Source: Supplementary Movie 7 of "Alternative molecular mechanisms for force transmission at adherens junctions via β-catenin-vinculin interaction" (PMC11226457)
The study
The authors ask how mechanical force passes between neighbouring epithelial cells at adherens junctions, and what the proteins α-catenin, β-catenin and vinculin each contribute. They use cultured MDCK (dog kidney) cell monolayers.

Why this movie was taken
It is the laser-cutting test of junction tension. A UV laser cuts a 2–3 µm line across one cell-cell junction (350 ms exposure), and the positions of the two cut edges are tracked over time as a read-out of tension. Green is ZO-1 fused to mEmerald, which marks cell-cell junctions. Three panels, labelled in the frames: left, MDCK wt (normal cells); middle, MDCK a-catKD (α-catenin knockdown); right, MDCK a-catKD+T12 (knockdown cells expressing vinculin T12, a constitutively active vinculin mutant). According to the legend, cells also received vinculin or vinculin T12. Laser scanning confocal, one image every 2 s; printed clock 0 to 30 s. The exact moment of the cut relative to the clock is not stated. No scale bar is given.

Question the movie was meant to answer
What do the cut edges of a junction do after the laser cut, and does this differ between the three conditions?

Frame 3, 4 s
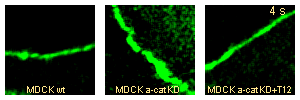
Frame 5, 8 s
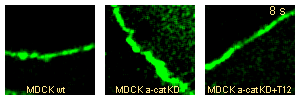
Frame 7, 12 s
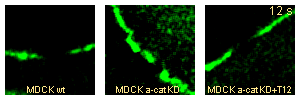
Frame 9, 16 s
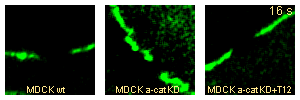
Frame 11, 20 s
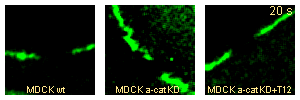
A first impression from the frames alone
The ranking of first gap sizes may partly reflect ZO-1 brightness rather than tension. Frames: at 12 s the wild-type and T12 gaps consist almost entirely of missing ZO-1, and surviving landmarks have moved little or not measurably. The knockdown line is much thicker and saturated on display, and it has the smallest first gap. Inference: if the laser's bleaching falls off gradually beyond the aimed line, a very bright junction stays visible closer to the centre of the cut than a dim one. Equal laser damage would then give a smaller apparent gap in the knockdown and similar gaps in the two thin junctions, which is the pattern seen without any difference in tension. Cut angle and length along each junction could add to this.

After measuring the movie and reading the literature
First laser gap is mostly vanished junction label
In the three junctions shown, the gap seen right after the laser cut is mostly junction label that disappeared rather than ends that sprang apart, and the brighter look of the α-catenin-depleted junction can explain only part of why its first gap is the smallest.

What was not tested comes first. The movie holds one cut per condition. There is no bleach-only or fixed-cell cut, no raw unsaturated image and nothing within the first 2 s. So why the three gaps differ stays open.

Junction tension is often read from how far the ends of a cut cell-cell contact spring apart. The first reader suspected that the first gap here reflects how bright the ZO-1 label is. I separated two claims: that the gap is missing label, and that brightness sets the ranking.

The first holds in 3 of 3 cuts. The first gap is 34.5 px in wild type, 30 in T12 and 11 in the knockdown at a mid threshold. Total ZO-1 loss equals what had lain in the gap, and all flanks dim. Simulated pure recoil, including display clipping, loses only about half as much or less. Landmarks could be measured on both sides in wild type only: they moved about 1 px in total. Recoil making up a quarter of the gap is not excluded. A bleach-only FRAP movie gives a similar static gap. Later the knockdown opens most, 11 to 24 px, against 2 px or less in the others at that threshold; at a lower threshold wild type gains 5.5 px.

The second claim is only partly supported. From unsaturated flanks the knockdown is about twice as bright as the thin junctions at the cut, up to four times locally. Removal profiles fitted to wild type and T12 predict each other within 2.5 px at mid threshold, yet predict 26.5-34 px for the knockdown. At the extreme brightness estimate one profile gives 18.5 px, so brightness could explain from almost nothing to about two thirds of the difference, most likely a third or less. Cut geometry, dose, focus or very fast recoil remain.

Why it matters: edges are tracked and speed is taken over the first 2 s. The plotted curves start at zero and reach about 3.55, 2.68 and 3.75 µm at the first point, matching the tabulated rates times 2 s. In Fig. 4c that distance is already present in the '0*' image and unchanged at 2 s. The published initial recoil therefore appears to include removed length (inference). Scoring was not blinded. The 10 µm bar does not fit the plotted micrometres.

The caveat is known: stress-fibre work fits a separate destroyed length, and a protocol warns that weak shots only bleach. This is a new case of a known measurement problem, not new biology.

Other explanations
1) Fast elastic recoil, larger in wt and T12 (the paper's reading). For: the ranking holds in published means of 15, 13 and 14 junctions; recoil could end before the first image; up to a quarter of the gap could be recoil. Against in this movie: wt landmarks barely move and loss exceeds the pure-recoil control. About 15% as the main source of this movie's first gap; the population difference cannot be judged from 3 cuts.
2) Brightness-limited visibility (first reader). For: the direction is right, and up to two thirds of the difference at the extreme estimate. Against: at the fitted estimate it predicts 26.5-34 px; in the less stretched Fig. 4c the KD tips look no brighter (by eye). About 12% as main cause.
3) Different cut length, angle, dose, or junction thickness. For: removed length about three times longer in wt and T12; Methods say only a 2-3 µm line 'across the membrane'; the KD gap was not fully dark until frame 8. Against: cut geometry is not visible, so this is untested. About 50%.
4) Cut ends leaving the focal plane: lost signal without sideways motion. Not tested, about 15%.
5) Bleaching without severing in wt and T12. For: nearly static edges, as in FRAP. Against: wt landmarks slowly open by about 4 px and T12's upper piece by about 2 px. About 15%, overlapping with 3.

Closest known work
Nearest: PMC4559901 (opened), stress-fibre laser cutting. It fits D_a, 'the length of SF destroyed by the ablation event', as a non-zero intercept and leaves out the origin. Same: the first gap contains destroyed length to be separated from retraction. Differs: stress fibres, no label-brightness test. Left as new: only the application to these junction cuts, and the estimate of how much brightness could shift the gap.
PMC10366990 (opened): Drosophila recoil protocol; too little power 'will only cause bleaching'; motion by PIV against a pre-cut control. Differs: no gap-size bias between genotypes.
PMC6424563 (opened): Xenopus junction cuts scored by vertex separation rather than cut tips; no brightness issue in the passages read.
PMC9577410 (opened): desmosomes in HaCaT and MDCK; no laser-cutting result in the passages read.
PMC11226457 (source, opened): treats the first gap as recoil.

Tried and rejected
Brightness as sole cause: fails at the fitted brightness with logistic and Gaussian-dose profiles from both source junctions, though the extreme estimate narrows the gap. Idealised looser profiles needed about 5 to 100 times; superseded by the fits.
My first pile-up test assumed no clipping; redone with clipping it is weaker but still separates pure recoil from the data by total loss.
1D landmark tracking of T12 and of the KD lower fragment: discarded, poor recovery or correlation below 0.75.
Different magnification: speckle correlation is alike in KD and T12 (0.73, 0.72 at 1 px), no sign of it; wt could not be checked because its background is clipped to black.
FRAP gaps as a brightness test: rejected, their size is set by the drawn region.

